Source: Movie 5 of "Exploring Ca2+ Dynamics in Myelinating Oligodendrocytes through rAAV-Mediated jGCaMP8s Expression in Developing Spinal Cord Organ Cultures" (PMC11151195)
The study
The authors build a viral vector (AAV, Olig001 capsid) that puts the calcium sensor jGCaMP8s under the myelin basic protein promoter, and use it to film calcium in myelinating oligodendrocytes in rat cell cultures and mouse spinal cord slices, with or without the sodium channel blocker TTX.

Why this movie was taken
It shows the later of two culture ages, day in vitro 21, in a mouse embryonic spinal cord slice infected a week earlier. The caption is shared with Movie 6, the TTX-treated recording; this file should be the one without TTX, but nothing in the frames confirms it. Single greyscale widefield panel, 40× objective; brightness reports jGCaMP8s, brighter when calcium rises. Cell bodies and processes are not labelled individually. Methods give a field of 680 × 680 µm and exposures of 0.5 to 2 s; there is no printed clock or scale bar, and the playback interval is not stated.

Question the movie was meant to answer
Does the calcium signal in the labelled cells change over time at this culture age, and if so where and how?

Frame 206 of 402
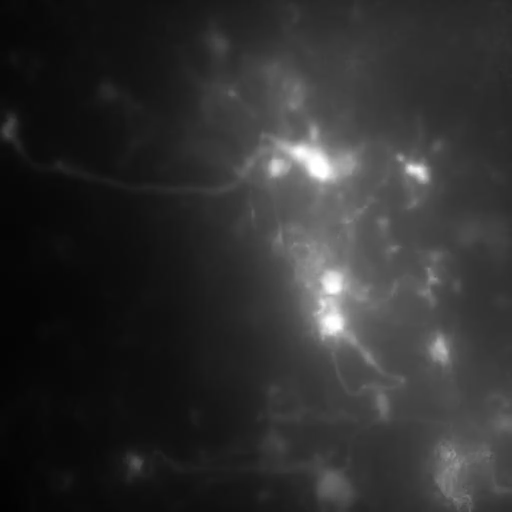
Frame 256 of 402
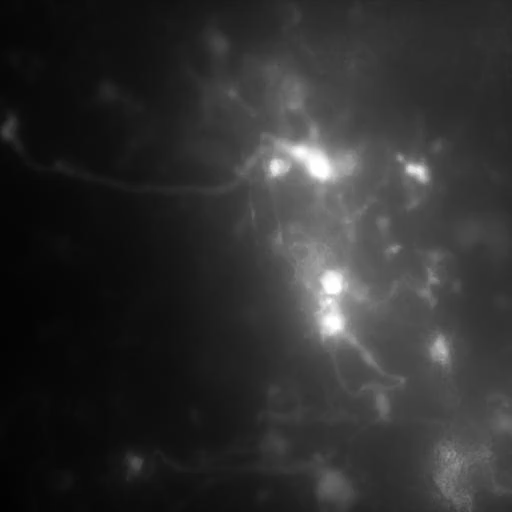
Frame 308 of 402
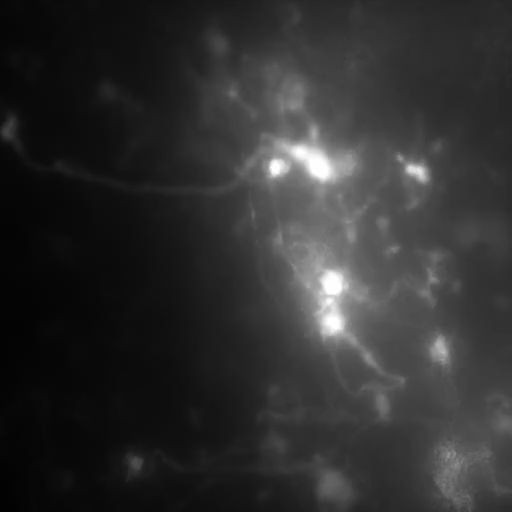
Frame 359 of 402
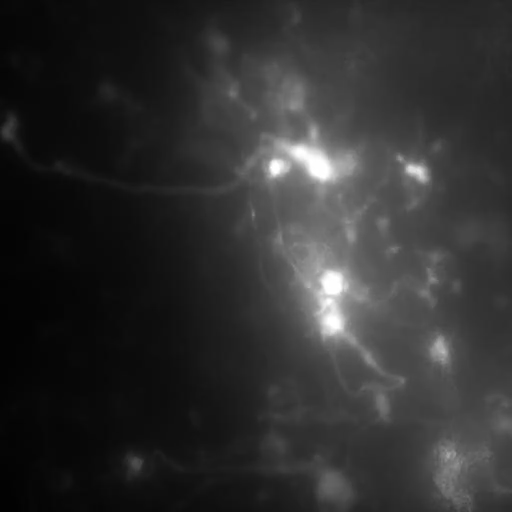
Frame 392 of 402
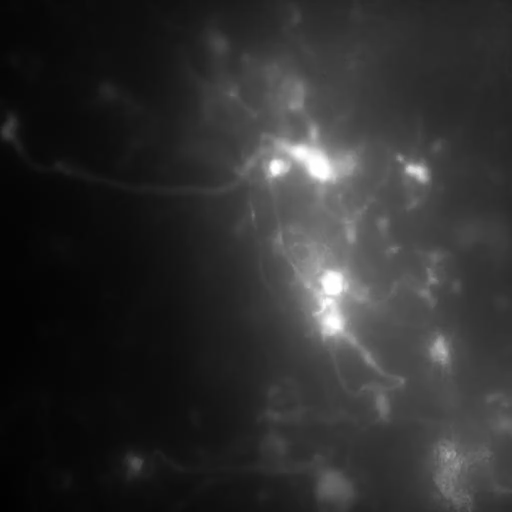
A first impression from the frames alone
One short segment switches on, wavers and stays on while the strand it meets does not. Seen: the segment is inconspicuous through about frame 246, clear at frame 269, and still present at frame 392. The notes record two peaks near frames 271 and 283, then a dip and a recovery. The diagonal strand meeting it changes far less. Known: in other work, individual myelin sheaths have shown calcium activity independent of the rest of their cell. Inference: a single sheath-like or process compartment entering a sustained, fluctuating calcium state. No marker identifies it as a sheath.

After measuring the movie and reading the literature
One oligodendrocyte process segment brightens and stays bright
In one spinal cord slice, one short patch of labelled oligodendrocyte process brightens, wavers and stays bright to the end of the film while the strand touching it changes by under 2%; the same patch also brightens in the one recording of this field made with sodium channels blocked.

Three things cannot be tested in these files. There is no calcium-insensitive label, so calcium is inferred from brightness. There is no stain, so 'sheath' is a guess. The elongated cell body is clipped, so independence from it is unknown.

What is seen is 1 patch in 1 slice. It lies where the beaded strand ends. It holds steady for 250 frames, reaches half its rise by frame 267 and 90% by 271, peaks again at 283, sinks to 62% of its rise at 299 and recovers. Between frames 246 and 271 its change is the largest of 1,107 windows, about 40 times the robust noise. Width and position hold while amplitude nearly triples, which does not meet the first reader's focus-based refutation. The file refreshes at frame 251, so the first small step and the exact onset are unreliable, but the main rise follows later.

The strand changes by at most 1.7%, although compression hides small changes and the strand site nearest the patch weakly follows it (r 0.54 here, 0.76 in Movie 6). A second faint tube, from the elongated cell, meets the patch too and brightened earlier. The first reader's anatomy is therefore uncertain. The patch is broad and blurred and could be a swelling or a small out-of-focus cell.

The same patch brightens again in the 1 TTX recording of this field, with constant width. It starts that file low, which suggests the bright state was reversible, though focus differs between files. Its last rise there is unmatched by any of 1,107 windows; its earlier rise is matched by 13. That sodium-channel firing is unnecessary is inferred from this single patch.

A local calcium rise in one process compartment, cut off by the end of the film, is my explanation (about 78%); focus change is the main rival (about 10%). Staying bright is not unusual: 14 of 22 scanned brightening events in this movie kept most of their rise.

The paper shows this field in Fig 4B but enlarges another spot. It pools many processes, finds no TTX effect at DIV21 and plots single events beyond 200 s. Brief local transients in process segments without neurons were published earlier in PMC7438061. What is left as new is one patch that brightens in both recordings. Mechanism and function are untested. An unclipped, uncompressed recording with a second label and MBP staining would settle identity and independence.

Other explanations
1) Focus or tissue movement: about 10%. For: blurred widefield patch; in Movie 6 focus differs, and sharpness of the (383,223) blob and strand creeps up (0.032 to 0.039; 0.018 to 0.020). Against: patch width and centre constant in both movies; rises, falls and recovers while the strand changes under 2%.

2) Codec artefact: about 3% for the whole event. For: refresh jump at f251 in every movie opened. Against: main rise at f264-271 and, in Movie 6, at f296 and f356, away from refresh frames.

3) Calcium arriving from the elongated cell or its tube: a version of the main explanation, about 30% within it. For: tube brightens first. Against: after f253 the tube varies at most 3.2% and its trace runs opposite to the patch (r -0.64). Unresolved because the soma is clipped.

4) A small out-of-focus cell body or swelling, not a process: about 25% within the calcium reading, from its width.

5) Damage or phototoxic calcium loading: about 5%. For: two cell bodies brighten steadily through the film. Against: the patch dips and recovers and is low again in Movie 6.

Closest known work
NEAREST: PMC7438061 (Rui 2020; passages opened). Same: spontaneous calcium transients confined to small segments of oligodendrocyte processes, without neurons. Differs: typically a few seconds, cultured cells.

PMC11151195 (source, opened): same field and class of event, pooled.

PMC10767123 (2024; passages opened): says transients occur locally in individual nascent sheaths and in cultured processes; no long plateau at one site in the passages read.

PMC12148935 (2025; passages opened): transients in zebrafish sheaths; mentions earlier high-amplitude, long-duration events in nascent sheaths of about 5 µm.

Baraban 2018, Krasnow 2018 and Battefeld 2019 were not found by my searches and not opened.

LEFT AS NEW: only that 1 patch in a DIV21 slice brightens in both the control and the TTX recording and stays up to the end of each.

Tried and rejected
Drift or defocus as the sole cause (width and centre constant in both movies). The f251 refresh as the whole event. Travel along strand or tube: no front seen in kymographs, but those pixels are often frozen by compression, so this is weak. Thin fibres as a blur reference: several fits failed or were meaningless; usable widths were strand 5.7 px and blobs or tubes 8-11 px. Sustained state as something rare: rejected, 14 of 22 events in this movie do it. Matching a Fig 4F trace to this patch: traces are unlabelled. A first registration call failed and was redone.

